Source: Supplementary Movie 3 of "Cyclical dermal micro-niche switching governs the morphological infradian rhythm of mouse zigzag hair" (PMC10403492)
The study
Zigzag hairs have three bends. The authors ask how the timing of the bends is set, looking at the hair bulb, where hair matrix cells lie against the dermal papilla (DP), whose cells form clusters called micro-niches (C1 to C4). Hair growth is synchronised by depilation of the back skin.

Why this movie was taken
To follow bulb cells live at 12 days after depilation. An anaesthetised R26-H2B-EGFP/Fucci596 double transgenic mouse was imaged by Airyscan confocal microscopy through incised skin. All nuclei carry H2B-EGFP (green); nuclei in G0/G1 also carry mKO2 (red, so orange or yellow where it overlaps green). Single panel; brackets in the first frame mark DP micro-niches C1, C3 and C2, top to bottom. The printed clock runs from 0:00:00 to 4:00:00 (read as hours); methods give 30-min intervals, so many file frames are probably repeats or added views. Scale bar 20 µm.

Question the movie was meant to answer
Do DP cells and the neighbouring hair matrix cells move, divide or change cell cycle state over these hours, and where?

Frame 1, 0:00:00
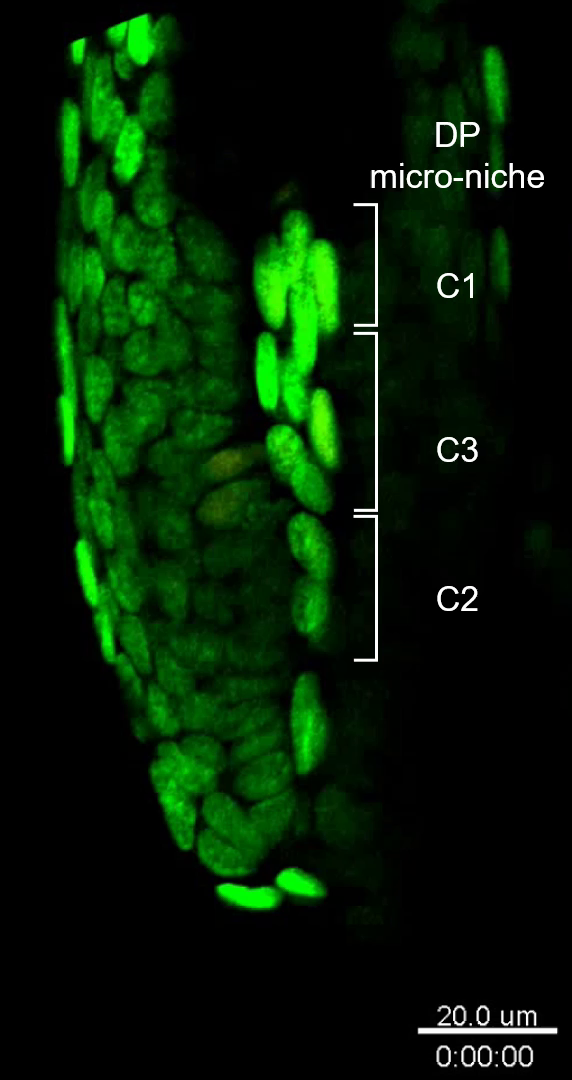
The hair bulb works as a growth engine. Epithelial matrix cells pack around a mesenchymal core, the dermal papilla (DP), and in growing follicles they divide rapidly, then move upward and differentiate into the hair shaft and inner root sheath. The DP normally divides little and instructs its neighbours with secreted signals. The movie asks whether its micro-niches rearrange, and whether the matrix cells facing them divide or change cell cycle state.

At 12 days after depilation, the follicle should be in full growth. The DP forms a slender column of bright, elongated nuclei, crowded in C1, looser in C3 and nearly single file in C2. The matrix nuclei beside it are dimmer, plumper and tightly packed, perhaps because repeated division dilutes H2B-EGFP, though promoter activity could also differ. Thin, flattened nuclei along the outer edge and base are probably dermal sheath.

Most matrix cells show no obvious mKO2, consistent with active cycling, since the reporter is degraded from S phase and builds up again only gradually in G1. Two neighbours beside lower C3 do carry it, placing them in G0/G1. A C3 DP cell and parts of C1 show a hint; strong EGFP may mask more. I see no clear mitotic figure yet.

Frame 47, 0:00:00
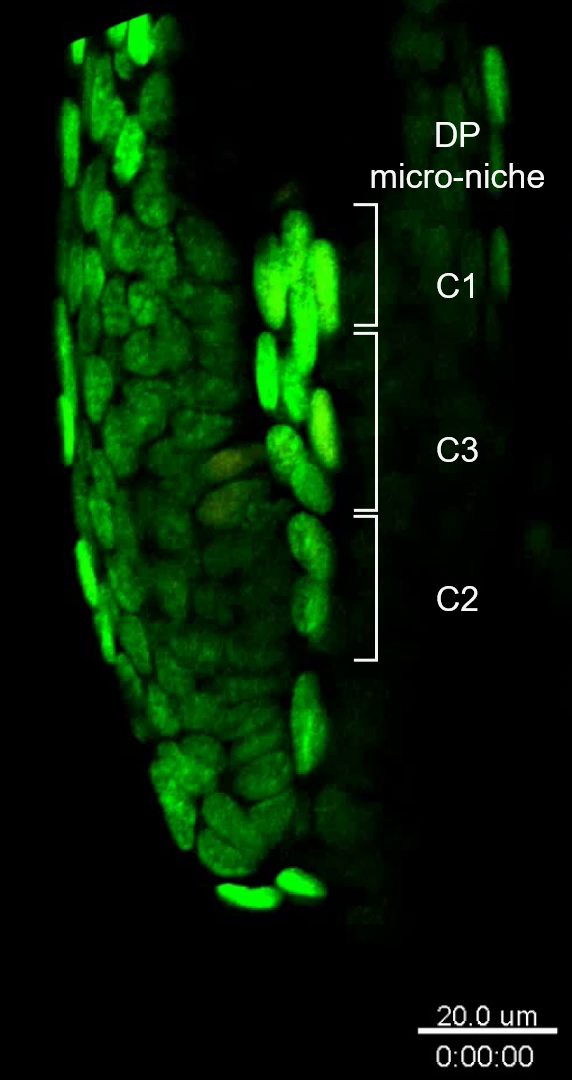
The bulb has not had time to do anything: the clock still reads 0:00:00 and every DP and matrix nucleus keeps its place, shape and signal, so this is the same time point held on screen. It says nothing yet about whether the micro-niches are stable or the matrix is dividing.

The held view does firm up part of the starting state. The outer C3 DP cell carries more mKO2 relative to H2B-EGFP than the DP cells around it, so it is probably in G0/G1, as expected for a cell type known to divide little. Its greener neighbours are not thereby shown to be cycling, because strong EGFP could hide weak mKO2. Just above the tip of C1, a small, dim nucleus also shows mKO2. It may be an epithelial cell leaving the cycle to differentiate, but its identity is uncertain.

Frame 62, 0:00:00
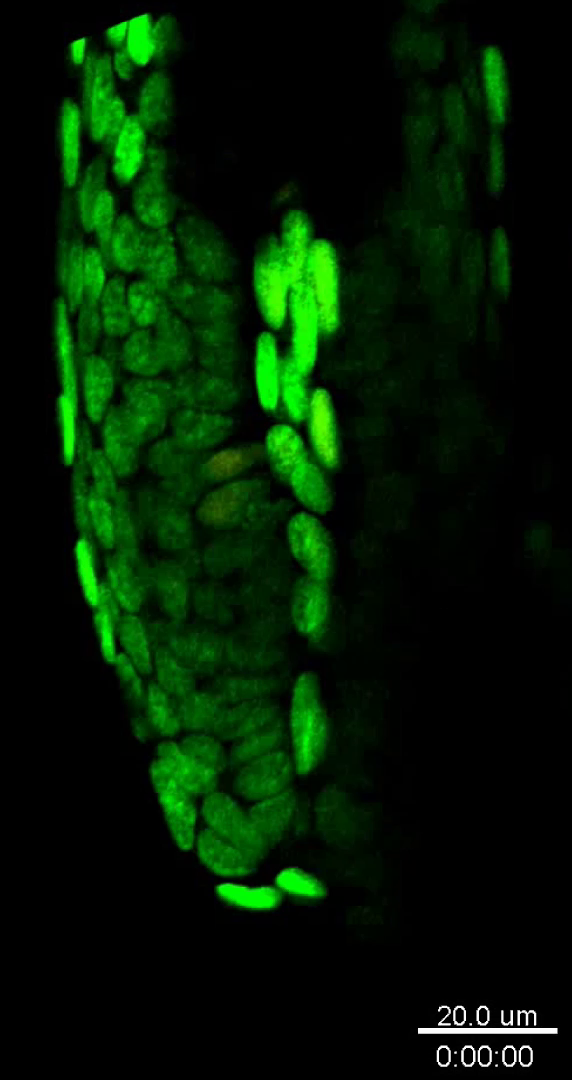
The bulb is still at its starting moment: the clock reads 0:00:00 and every DP and matrix nucleus keeps its place, shape and mKO2 level, so there is still no evidence for or against movement, division or cell cycle change.

With the brackets gone, the epithelium on the far side of the DP shows faintly, with dim nuclei and a few thin, brighter ones along its outer edge. The DP is therefore a core with matrix on both sides, as expected in a growing bulb. That far side is probably dim because it lies out of the focal plane or deeper in tissue, so its lack of mKO2 cannot be read as active cycling; only the well-resolved side can be judged. The lone elongated nucleus below C2 lies outside the three marked niches and is perhaps a DP stalk cell linking the papilla to the dermal sheath at the base.

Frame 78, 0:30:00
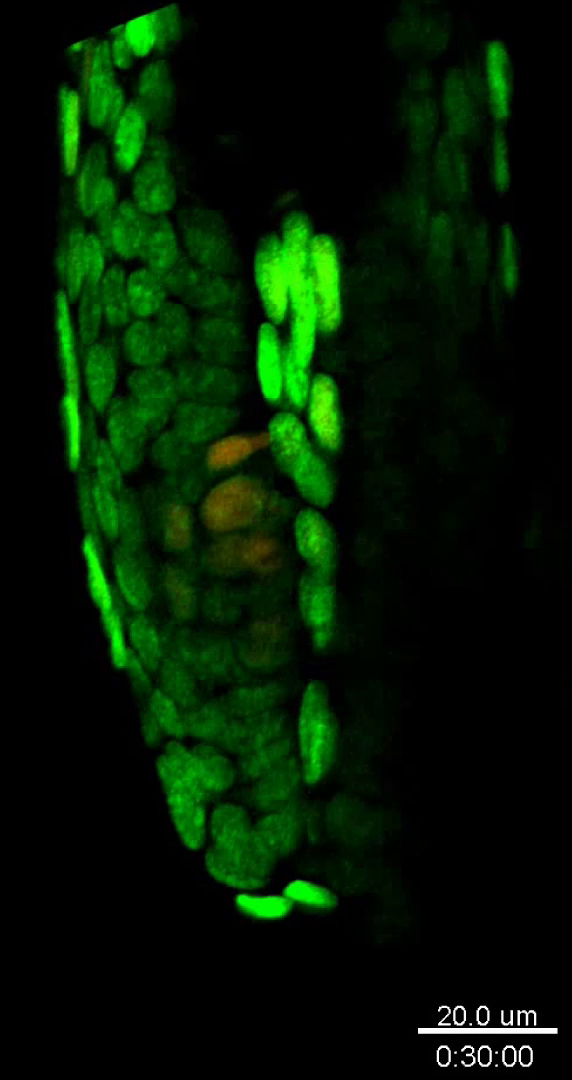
Matrix cells beside lower C3 and C2 are building up mKO2, as cells do while they remain in G0/G1. In the two nuclei that carried it at the start, mKO2 rises about threefold relative to H2B-EGFP, while H2B-EGFP itself hardly changes. A third nucleus just below has become clearly positive, and weaker signal appears in two nuclei farther from the DP and one lower beside C2. The outer C3 DP cell keeps its ratio and the other matrix stays negative, so neither a uniform gain change nor a focal shift alone explains the rise.

These neighbours may have entered G1 at a similar time, or be held there by a shared DP cue. The fold change is probably exaggerated, because the display hides very weak signal, and altered outlines show that depth contributes to some newly visible cells. Persistence will help decide.

The bulb stretches slightly: upper DP and matrix nuclei rise 1–2 µm, outer C3 most, while the base and the nucleus below C2 move about 1 µm the other way. DP order is kept, so this looks like tissue deformation rather than migration. No mitotic figure is clear.

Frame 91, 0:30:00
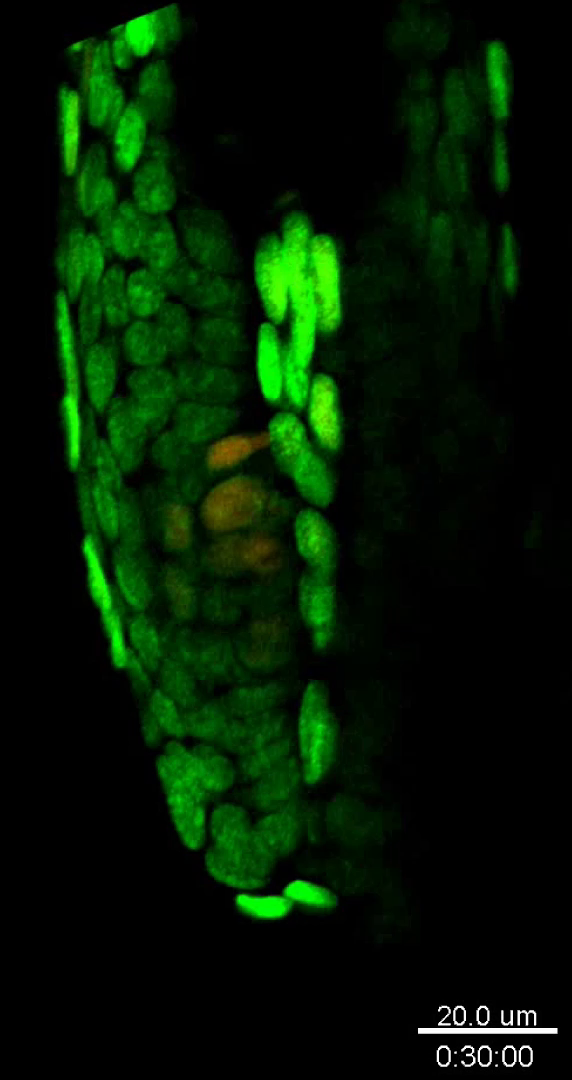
The bulb has not moved on: the clock still reads 0:30:00 and every DP and matrix nucleus keeps its place, outline and mKO2 level, so this is the same time point held. The G0/G1 patch beside lower C3 and C2 has therefore not yet passed the persistence test.

The held view does show how these cells sit against the DP. The uppermost mKO2-positive cell tapers into a thin extension that reaches the C3 DP cell beside it. Because this reporter is normally nuclear, the extension is probably a nucleus squeezed between neighbours, or the edge of a second nucleus, rather than proof of a cell process; either way, a G0/G1 cell lies very close to the DP. The third positive nucleus is uneven, with mKO2 strongest on its DP-facing side, so it may be two overlapping nuclei, and my earlier count of one is uncertain.

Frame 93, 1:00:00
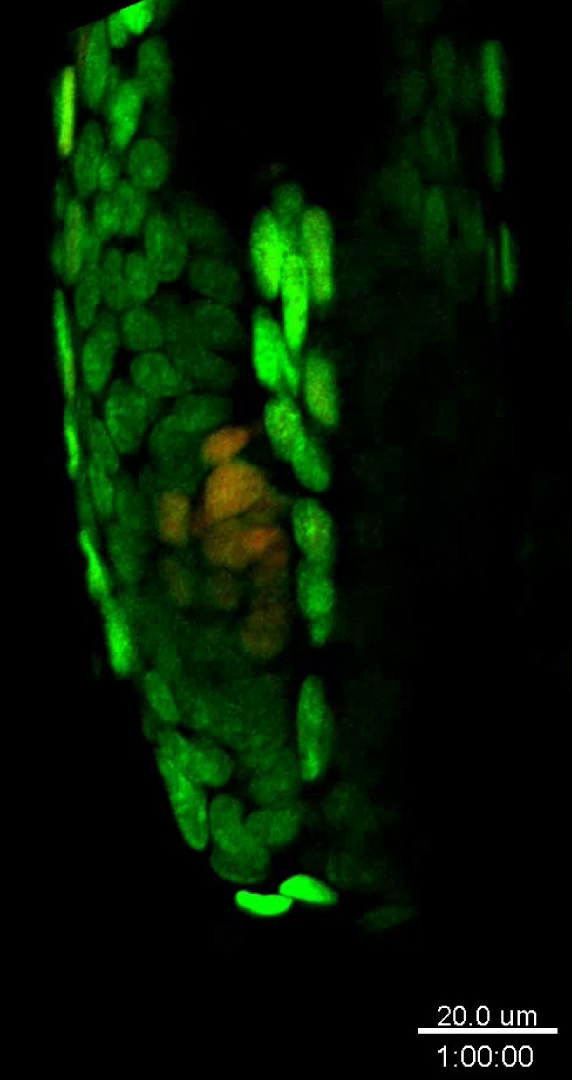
The G0/G1 patch has passed its persistence test: matrix cells beside lower C3 and C2 keep their mKO2, it rises again relative to H2B-EGFP in the large cell and in a cell away from the DP, and more cells now show it, with a chain of positive nuclei running down the DP-facing side of C2. Clear mKO2 now covers about 23% of the nuclear area at this level, against 12% half an hour ago. Matrix cells higher up and at the base remain without obvious signal, so the G0/G1 state is regional. A shared local cue, perhaps from the DP, could hold these neighbours in G1 together, though a changed section may add some of the newly seen cells.

The outer C1 and C3 DP nuclei do not join in: they lose mKO2 and H2B-EGFP together, as nuclei slipping out of focus would. Some thin nuclei of the outer layer do gain mKO2, so the rise is not confined to DP neighbours.

C1, C3, the adjacent matrix and the near-side sheath shift upward by about 2–3 µm while the base holds still. DP order is kept, suggesting tissue tilt or stretch rather than DP migration. I see no clear mitosis.

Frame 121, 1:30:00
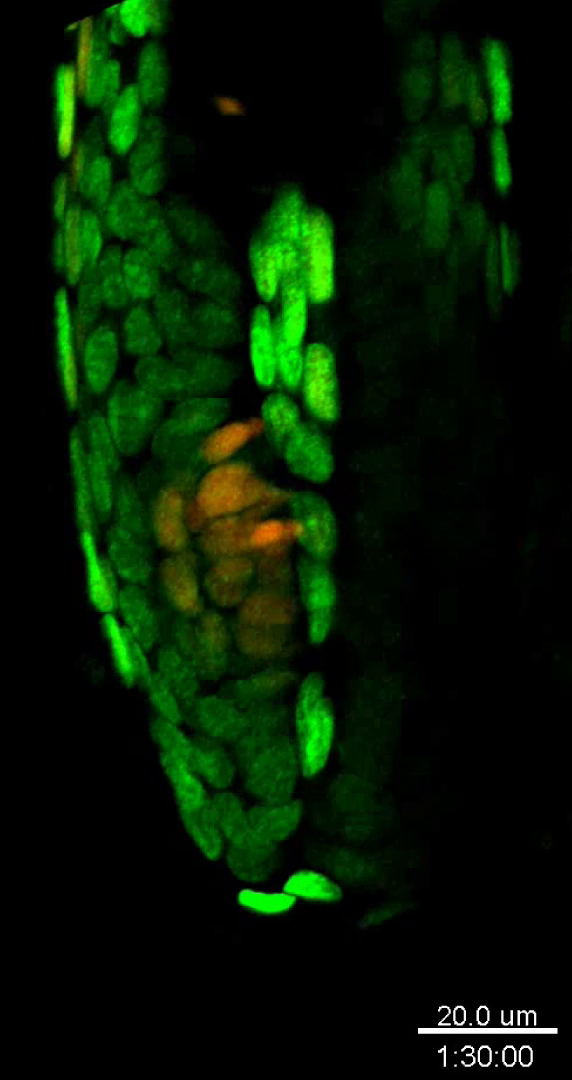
The G0/G1 matrix cells are now pressed more visibly against the DP. The uppermost mKO2-positive cell is longer and its tip reaches the lower C3 DP cell. The large one below tapers toward upper C2, and a small, strongly positive body now touches that C2 cell from a short distance away 30 minutes ago. These cells could be extending toward the DP, perhaps to receive its signals, but nuclear outlines have also changed in C1, C3, the upper matrix and the base, so a focal shift may have brought their tapered ends into view. The upper tip has little H2B-EGFP for its mKO2, so it may be cytoplasm or an overlapping cell rather than squeezed nucleus.

The patch also widens, to about a third of the nuclear area at this level, with positive nuclei on the side away from the DP now distinct. In one of these the mKO2 rises relative to its own H2B-EGFP, as does that of the large cell, so continued accumulation in G0/G1 contributes and not only a new section. Negative matrix above and below still bounds the patch, although more thin nuclei of the outer layer turn positive.

DP cells keep their niches, and I see no clear mitosis. A lone mKO2-positive body above C1 could be a differentiating shaft cell or cell debris.

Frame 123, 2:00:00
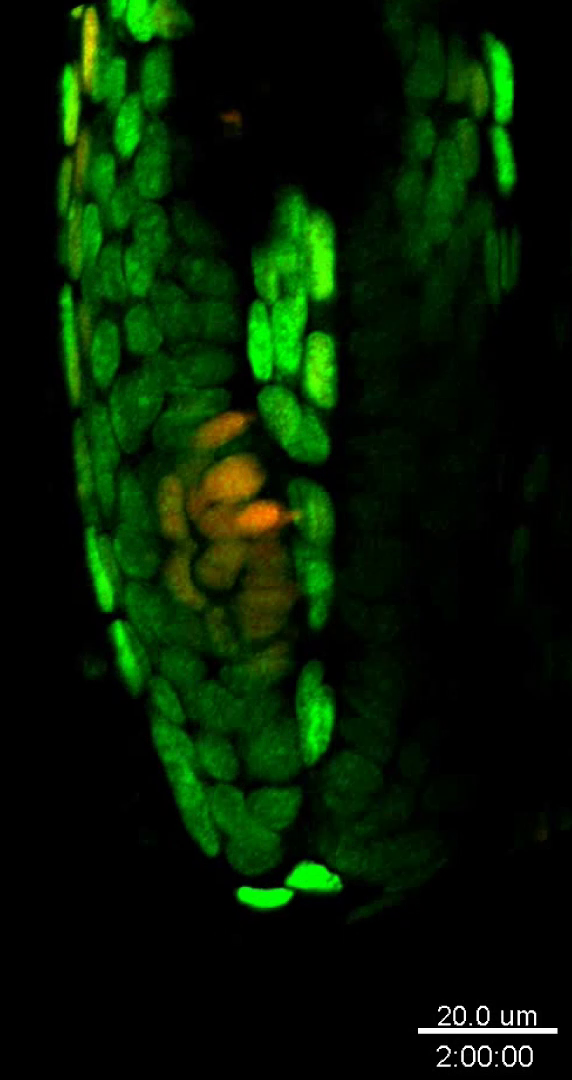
The G0/G1 matrix cells keep their state but change how they meet the DP, so last interval's apparent advance was not a collective, one-way move. The uppermost mKO2-positive cell's tip now stops short of C3, and the large cell below has lost its taper and looks oval. The small, strongly positive body beside C2 now appears as a fuller nucleus with a thin extension still meeting the DP cell.

That extension carries mKO2 but little H2B-EGFP along most of its length, which favours cytoplasm over squeezed nucleus. These cells may extend and retract processes to sample DP signals, but a focal shift could also slice fixed processes differently, as the altered outlines in C1 and the fading body above it suggest.

The patch keeps roughly its borders, with no clear mitosis, consistent with a lasting G0/G1 zone. C3's outer cell, C2 and the patch rise about 1–2 µm while most of C1 stays put; with DP order unchanged, this is probably tissue deformation rather than niche exchange.

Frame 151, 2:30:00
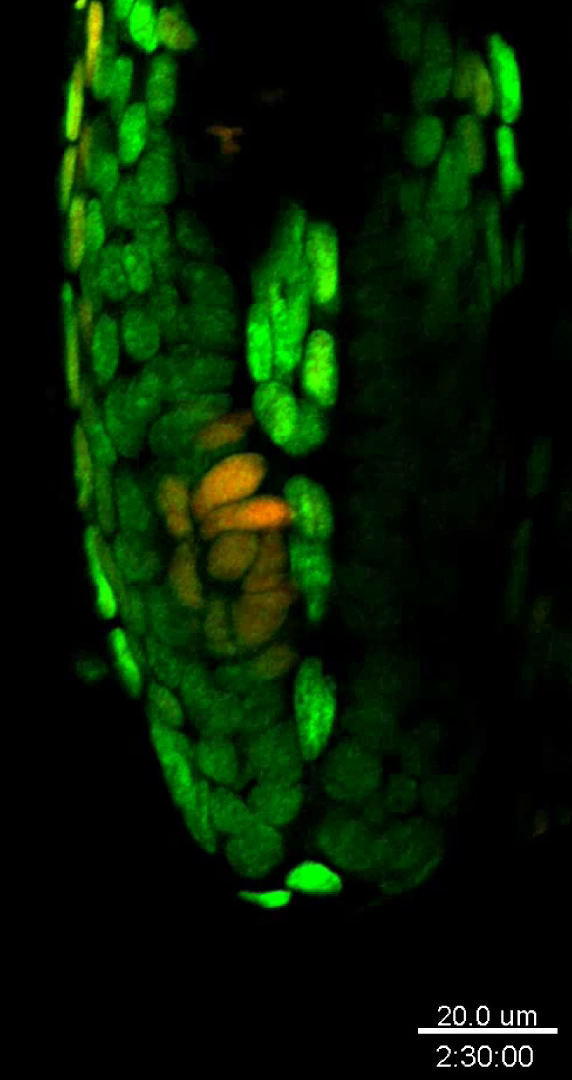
The G0/G1 zone holds for another half hour while its cells again change how they meet the DP. The small, strongly mKO2-positive cell beside C2 now shows a long, broad body ending at the C2 cell, where a thin extension reached it before. Its nucleus may have moved into that process, or the focal plane may now cut through its fuller part.

The uppermost positive cell has lost much of its mKO2. S-phase entry can clear this reporter quickly, but its H2B-EGFP does not stand out as mKO2 falls, so slipping out of focus is likelier. Its tip nearly meets C3 again, mostly because the C3 nucleus now lies slightly closer. The large cell below is elongated again.

Far-side basal matrix nuclei come into view, confirming a changed optical section. DP order holds, with no clear mitosis. The body above C1 is irregular and lacks visible H2B-EGFP, so debris or autofluorescence now fits better than a shaft cell nucleus.

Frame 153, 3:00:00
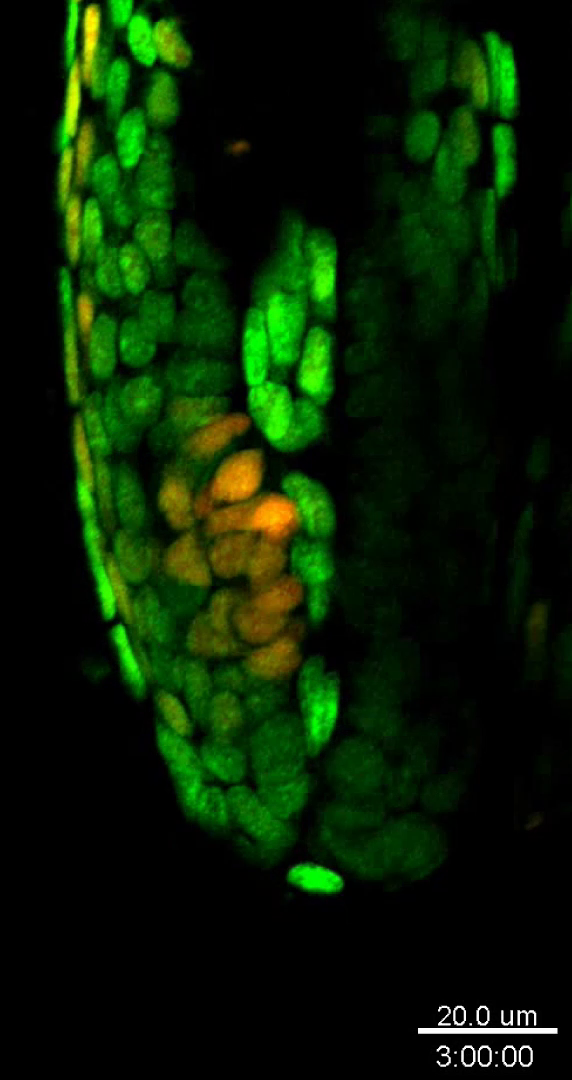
The G0/G1 cell beside C2 now has its nucleus at the DP: its strongest mKO2 and H2B-EGFP lie together in a rounded body against the C2 cell, while a dimmer tail trails away from the DP. Over the last hour this cell has gone from a thin extension at the DP, through a long body, to this shape. That order fits a nucleus moving through an elongated cell into a DP-directed process, though a tilted, fixed cell sliced at new depths, or a second cell forming the tail, could look the same.

The uppermost positive cell is again long and mKO2-rich, so its earlier loss was focal, not S-phase entry. The large cell below points toward the C3–C2 gap.

The G0/G1 state also begins to appear beyond the patch. Weak mKO2 comes up in the upper matrix and toward the base, including in an outer matrix nucleus that had none half an hour ago and keeps its shape and place. A vanished basal sheath nucleus shows that the section has changed too, but the DP does not gain mKO2 in the same way, so these matrix cells are probably accumulating the reporter. DP order holds, and no clear mitosis is visible.

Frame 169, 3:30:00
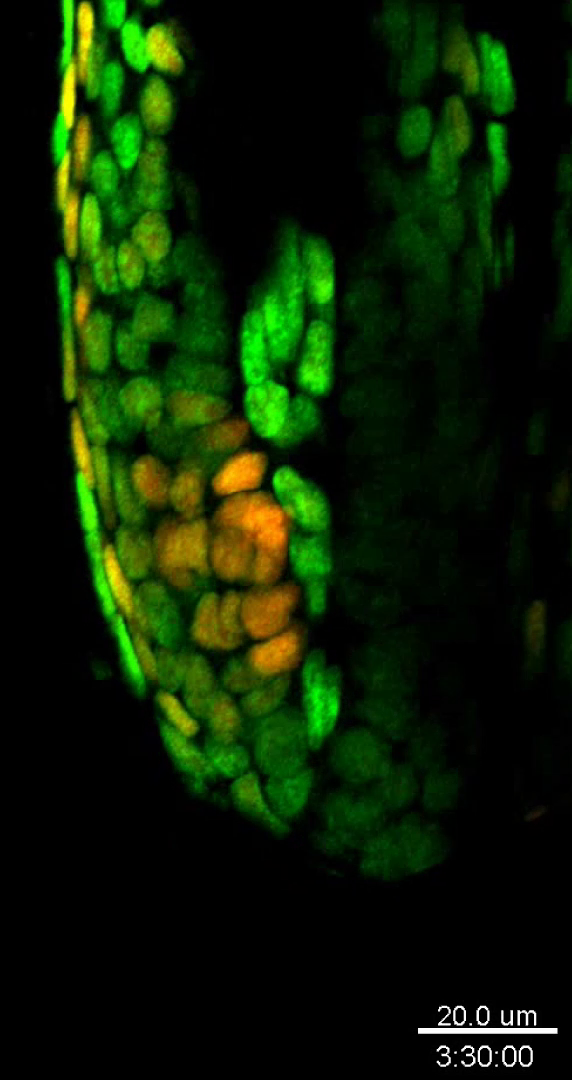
The G0/G1 state now spreads well beyond its first zone. Upper matrix nuclei that were clearly negative at the last few time points keep their places but take on mKO2, so clear signal covers about 30% of the nuclear area there, up from 8%, and about 18% at the base. The zone facing C2 stays strongest, and the two lower nuclei there look richer. The outer C3 DP nucleus does not gain, so a uniform gain change fits poorly. More matrix cells are probably staying in G1 long enough to accumulate the reporter, as expected if the cycle slows or stops. The matrix column touching upper DP lags behind.

The cell beside C2 keeps its strongest mKO2 close to the DP but loses its trailing tail, and its signal sits in a broad, blunt body. A nucleus that has moved up to the DP could look like this. So could a tilted cell cut at another depth, or overlap with the positive nucleus below. Mitotic rounding is unlikely, because mKO2 stays high and no condensed chromatin is visible.

The section has changed somewhat: basal sheath nuclei disappear and the uppermost positive cell dims again. DP cells keep their niches, which argues against exchange between them over these hours.

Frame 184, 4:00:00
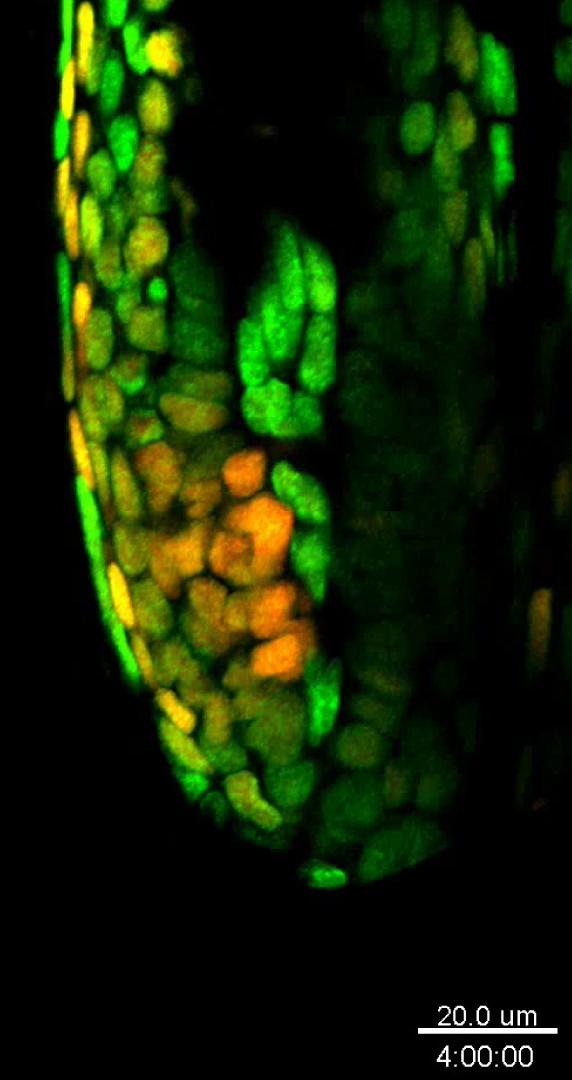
By the end, G0/G1 has become the rule across the near-side epithelium rather than a local state. Clear mKO2 covers about 84% of the nuclear area in the zone facing lower C3 and C2, and about half of it in the upper matrix and base; many thin outer-layer nuclei and some far-side nuclei join in. The same upper matrix nuclei have brightened over successive time points while the outer C3 DP nucleus has not, so a signal-level or section change does not account for it. Matrix cells are probably slowing or stopping in G1. Normal cycle exit could contribute, but such a broad rise in exposed tissue also fits stress from surgery, anaesthesia or light. The matrix column touching upper DP is still the least positive.

A new, smooth, round body about 3 µm across, bright in H2B-EGFP and lacking mKO2, sits in a dark space in the upper matrix. Single and much smaller than its neighbours, it looks more like a shrunken dying nucleus than a mitosis. Two nuclei below it have H2B-EGFP gathered to one side, perhaps early condensation or overlap.

The mKO2-rich body at C2 is angular and curves around a dimmer neighbour, so overlap may explain some of its earlier apparent nuclear movement. I see no clear mitosis, and DP cells have kept their order.

